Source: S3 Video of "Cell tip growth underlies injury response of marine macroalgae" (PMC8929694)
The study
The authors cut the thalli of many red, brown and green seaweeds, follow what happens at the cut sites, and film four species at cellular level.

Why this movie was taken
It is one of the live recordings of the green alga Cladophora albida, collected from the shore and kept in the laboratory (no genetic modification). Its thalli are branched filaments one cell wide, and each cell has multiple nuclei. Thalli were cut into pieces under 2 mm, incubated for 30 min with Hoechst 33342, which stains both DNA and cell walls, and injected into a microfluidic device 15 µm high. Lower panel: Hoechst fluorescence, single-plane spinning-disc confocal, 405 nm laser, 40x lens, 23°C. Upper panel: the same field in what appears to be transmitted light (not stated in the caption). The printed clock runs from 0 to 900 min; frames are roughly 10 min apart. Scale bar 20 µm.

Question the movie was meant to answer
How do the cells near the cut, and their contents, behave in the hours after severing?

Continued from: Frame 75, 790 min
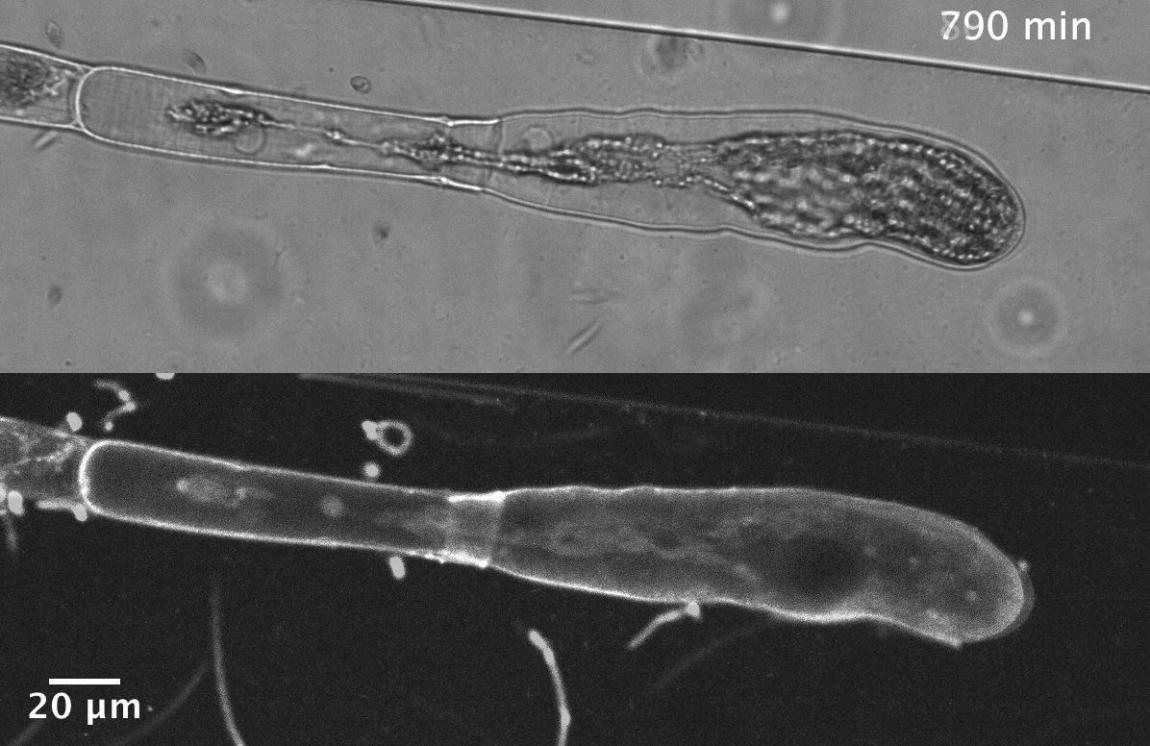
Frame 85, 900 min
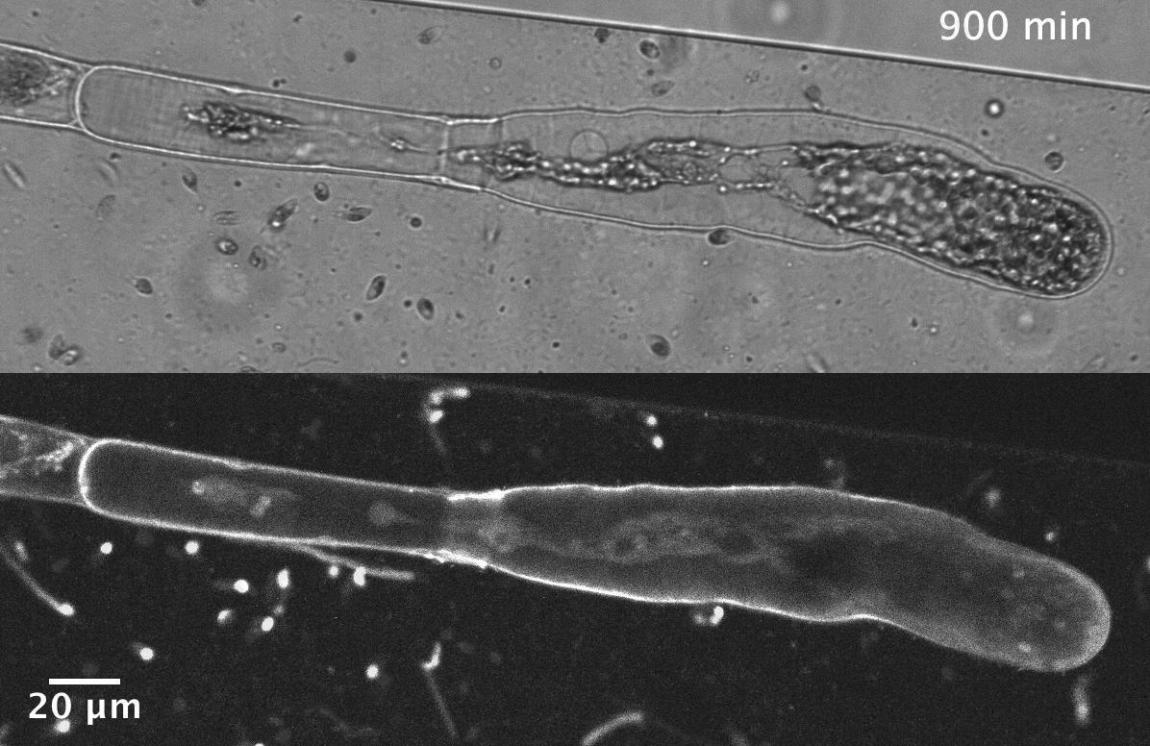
The regenerating cell has completed its turn and is extending straight along the new oblique course. Its apex gains about 25 µm, averaging about 14 µm/h, with a dome near 30 µm wide ahead of the older 36 µm bulge. The yielding zone has probably stabilised at its new site. The exposed cross wall has now become roughly 190 µm of new cell, and no new cross wall is evident.

The main chloroplast body's rear moves about 25 µm, matching the tip, and the visible apical nuclei keep their place within it. The mid-cell clump advances about 20 µm and clears the neck. A rounded, weakly Hoechst-stained body in the otherwise clear old tube also moves about 15 µm toward the neck, so forward transport still reaches that far back. The rearmost clump and its nuclei gain only 4–7 µm. Its tether is now interrupted or too thin to see, so that cytoplasm is almost uncoupled from forward transport. The vacated regions are probably vacuole.

Many small, Hoechst-positive cells fill the medium from about 860 min, changing position between frames as swimmers would. They could be flagellates or algal swarmers; tip growth continues, and this cell remains sealed.

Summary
*Cladophora albida* seals a wound at its existing cross walls, so losing one multinucleate cell left its neighbour intact and free to regrow. That cell's exposed cross wall stayed nearly flat for about 20 min, bulged by 40 min and cleared the dead stub at 150–160 min. Its tip advanced at about 6 µm/h inside the stub, 11–12 µm/h on emerging, 16 µm/h between about 300 and 440 min, and mostly 11–15 µm/h after that, without stopping, while older walls largely held their shape. Once free, it swelled into a club, elongated, and from about 720 min turned obliquely, slowing only briefly. By 900 min the outgrowth was roughly 190 µm long, with no visible cross wall.

The contents followed from the beginning. Nuclei and chloroplast near the cut drifted forward from about 30–40 min, and from about 130 min the rear layer left the inner septum, leaving clear regions that are probably vacuole. By 610 min a dense apical body, its nuclei keeping their spacing, advanced with the tip while the rear cytoplasm barely moved. Turgor acting on locally loosened wall probably drives growth, and the cytoskeleton probably carries the contents; neither was measured.

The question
The movie answers this clearly for one cell, but only partly in general. The severed cell does not recover; its intact neighbour converts the cut-facing cross wall into a growing tip, seen between 0 and 240 min. Its contents redistribute: the rear clears and the new part fills by 540 min, the rear clump is joined by thin strands at 710 min and almost uncoupled by 900 min. The next cell inward stays clumped, its contents shrink from the septum, and it does not regrow. A second *C. albida* filament filmed in the same study behaves alike at its cut end, with forward-moving contents and a clear zone at the rear.

Severing itself is not filmed, and there is no uncut filament for comparison. Hoechst cannot separate new from stretched wall. Nuclear division is not seen here, whereas the second filament has nuclei marked by the authors as mitotic from about 260 min and a new cross wall by 2100 min. Timing therefore varies between cells; a single plane with blended frames could miss a division, and 900 min may be too early for a cross wall.

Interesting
1. The cell grows only at its cut-facing end, although the inner neighbour also looks damaged and the septum bows toward it. An open neighbour is probably not required: in the second filament, the next intact cell domes its own septum forward after about 100 min and grows into the living, regenerating cell, in the same direction. That favours a shared, inherited polarity. I am confident of the one-sided growth here, less so of the inner cell's death. Viability dyes and laser killing of either neighbour would test it.

2. The apical chloroplast and nuclei travel as one body while the rear clump is left behind. I am confident of the motion; cytoskeletal linkage is a guess. Tracking nuclei in three dimensions during separate actin and microtubule inhibition would test it, with tip growth monitored because stopping growth alone could stop transport.

3. The tip changes direction with only a brief easing to about 10 µm/h, so the site and the rate of wall yielding may be controlled partly separately. In liverwort rhizoids, microtubule drugs make tips wavy or branched without abolishing growth (PMC8177534), so a microtubule-positioned growth site is one candidate. I am confident of the turn but not of its cause. Directional light, altered chamber depth, wall pulse-labelling and low-dose microtubule drugs would help separate light cues, confinement and internal repositioning.

